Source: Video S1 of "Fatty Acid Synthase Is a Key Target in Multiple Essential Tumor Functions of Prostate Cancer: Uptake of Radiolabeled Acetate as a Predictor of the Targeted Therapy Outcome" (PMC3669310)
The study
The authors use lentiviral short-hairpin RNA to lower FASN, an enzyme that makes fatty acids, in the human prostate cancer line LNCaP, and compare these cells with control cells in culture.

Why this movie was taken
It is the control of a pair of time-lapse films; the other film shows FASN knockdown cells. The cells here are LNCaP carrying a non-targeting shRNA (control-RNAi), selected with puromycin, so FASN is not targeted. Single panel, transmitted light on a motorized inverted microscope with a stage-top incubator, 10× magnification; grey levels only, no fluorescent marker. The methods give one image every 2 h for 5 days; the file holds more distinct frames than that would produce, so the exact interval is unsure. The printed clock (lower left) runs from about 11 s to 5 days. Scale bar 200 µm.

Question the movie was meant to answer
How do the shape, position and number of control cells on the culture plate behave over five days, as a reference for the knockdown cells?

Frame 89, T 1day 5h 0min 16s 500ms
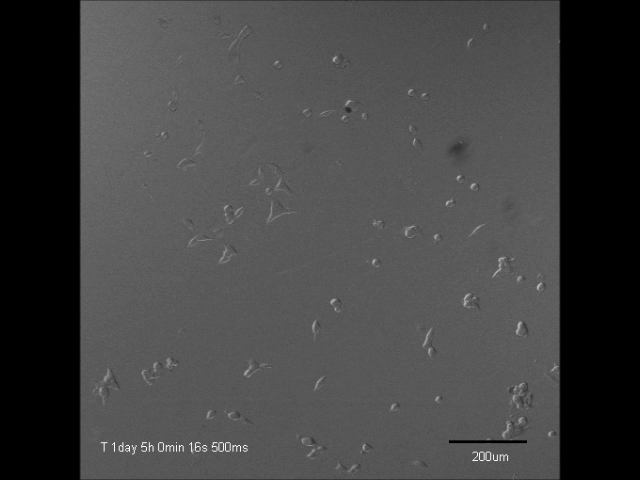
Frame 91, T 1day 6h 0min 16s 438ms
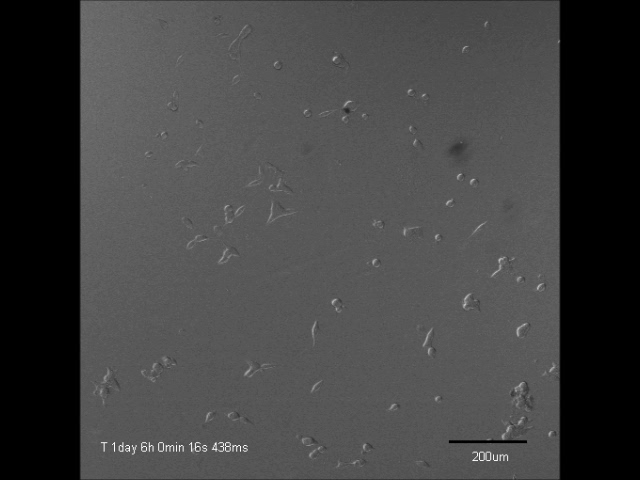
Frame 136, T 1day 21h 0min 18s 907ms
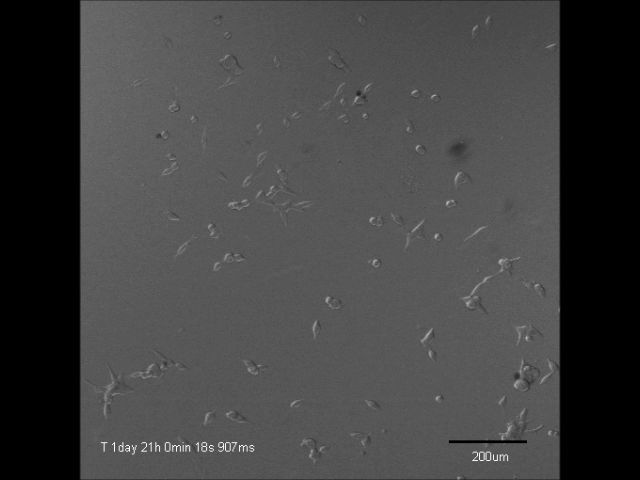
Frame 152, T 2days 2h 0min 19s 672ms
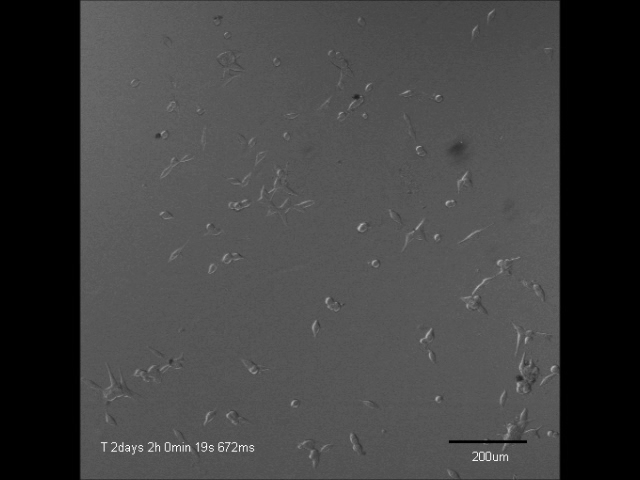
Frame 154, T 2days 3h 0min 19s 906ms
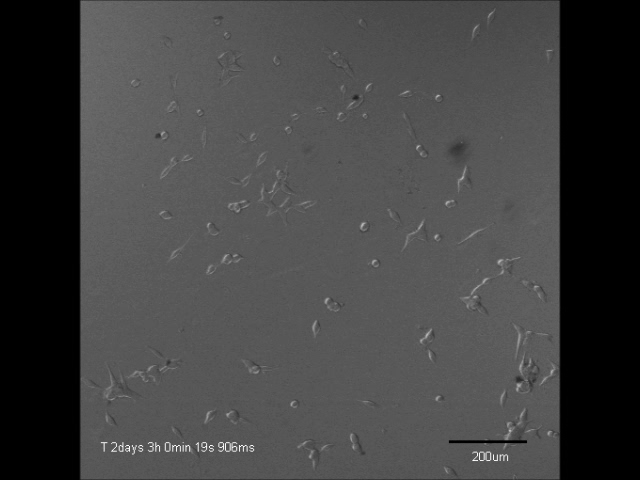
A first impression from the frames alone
A cell stays round while a body beside it darkens and rounds, then the cell spreads and the body persists. Seen: the sphere has a small nub at about 27 h. The nub is grey at 37 h, darker by 41-48 h, and a compact dark disc by about 61 h. The sphere stays round until about 58 h. By 61 h it has been replaced by small pointed, spread shapes next to the disc. The disc lasts to 120 h and shifts by roughly 20 µm with the cells around it, so it is probably attached to them rather than to the plastic. Inference: a dying sister cell or extruded body may condense on a live cell and be retained, with the survivor spreading once the body has separated. A particle that stuck and gathered precipitate would also fit. Gradual darkening next to one cell is harder to explain by debris settling once. The notes count dark bodies but do not describe this sequence.

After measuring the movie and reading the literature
Debris beside a live cell slowly turns black
A faint speck lying against a round prostate cancer cell slowly turned opaque over about a day and a half while the cell stayed round and then flattened, but specks on bare plastic darken in the same way, so touching a live cell is not needed.

No stain or cell-free well exists, so what the dark body is made of, and whether this one was once a cell, cannot be tested here.

The sequence itself is real. In the control film a faint smudge beside a round cell turns into an opaque disc: relative brightness 0.97 at 23 h, 0.80 at 37 h, 0.52 at 59 h and about 0.43 from 67 h, while empty plastic stays near 0.97. The cell stays round to 59 h, then spreads at 60-63 h, perhaps after dividing. The disc stays to the end and wanders over 31 x 18 um, against 2-6 um for five bodies or specks used for comparison, so it is probably attached to cells. Two details change: the smudge is there in the first hours, not new at 27 h, and the disc does not come off before the cell spreads.

The proposed story, a body condensing on a live cell that then frees itself, is only partly supported. Darkening does not need a live cell in contact: 7 of 9 darkening sites in this film have almost no cell signal beside them, 5 of 9 none at all, while 2 of 9 lie by live cells (detection check). In the knockdown film 10 of 12 chosen sites start pale and darken, and 6 of those 10 are clearly free of contact. Two round cells there were seen to collapse, fade and then darken 10-15 h later. Spreading is not tied to a body: 4 of 6 body-free round cells also spread late, and of 2 cells with a body one spread and one stayed round.

Some results go against a pure bystander view. This pair darkened earlier, at 39 h, than all nine comparison sites, 53-87 h; contact might hasten it, but this is one pair. A few bodies were dark from the start. Darkening was nearly synchronous in the knockdown film (9 of 10 sites at 30-38 h) but not in the control.

Most likely, then, a remnant of a dead cell or debris stuck to the round cell slowly became opaque. Mineral or mineral-protein from the medium is a fair guess, not a finding; late chemical change in the remnant is the main alternative. The paper does not discuss dark bodies; Figures 4B and 5 contain some, unlabelled. The nearest work opened shows calcium phosphate on apoptotic kidney cells in osteogenic medium. What is left as new is an hourly time course, useful mainly as a caution for counting dark spots as fresh deaths.

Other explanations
1. Sister cell or body extruded by the sphere at 27 h: against, a smudge is present earlier; a sister that died before or at plating remains possible (~0.15).
2. Particle arriving already dark: excluded for this body, which darkens in place.
3. Condensation or late chemical change of a dead remnant without uptake: not excluded (~0.3). Ghosts d and f first go pale and darken 10-15 h later, which is not simple shrinkage.
4. Microbial growth on debris: not tested; plateau and antibiotics in the medium argue against (~0.05).
5. Focus, drift or display change: against, flat blanks and small drift.
6. Cell is held round by the body and released: of 6 round body-free cells or small groups followed from an automated list of 12, 4 spread late ((91,412) ~52 h, (398,438) ~58 h, (218,374) and (235,437) ~76-84 h) and 2 are unclear or stay round ((95,427), (115,364)); of 2 spheres carrying a body, this one spread and (261,374) was still round at 119 h. Numbers are too small for a rate, but a body is neither needed nor enough.

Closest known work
Nearest opened: PMC6349935, HK-2 kidney cells in osteogenic medium; calcium phosphate appears by day 5 only in or near apoptotic areas, proposed as nidus. Same: deposits tied to dying cells over days. Differs: fixed time points, osteogenic medium, chemistry shown. PMC6565680 (opened): commentary on cell death before ectopic calcification. PMC9916520 (passages): lysing valve cells and debris nucleate hydroxyapatite; electron microscopy, pro-calcific medium. PMC2636888 (passages): mineral-protein particles form in culture medium with serum; no dead cells involved. Listed only, not opened: PMC3273345, PMC10563152. Left as new: an hourly optical time course of single remnants in ordinary medium, without chemistry. My search was short and title/abstract based, so absence in print is not shown.

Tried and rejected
Body appearing at 27 h: rejected. Live contact required: rejected by 5 of 9 S1 sites with no contact at any scored hour. Body controlling roundness: not supported by 6 body-free and 2 body-bearing round cells. Already-dark particle, focus and drift: rejected. Shared darkening clock: fits S2 (9 of 10), fails in S1. My earlier statement that 8 of 8 S2 sites darkened from ghosts was too strong: two were grey from the start. First contact cut-off was insensitive in S2 and was replaced. Automatic whole-field counting failed in S2 because cell shadows pass the threshold, so no total of bodies is claimed. One run gave no output and was redone.

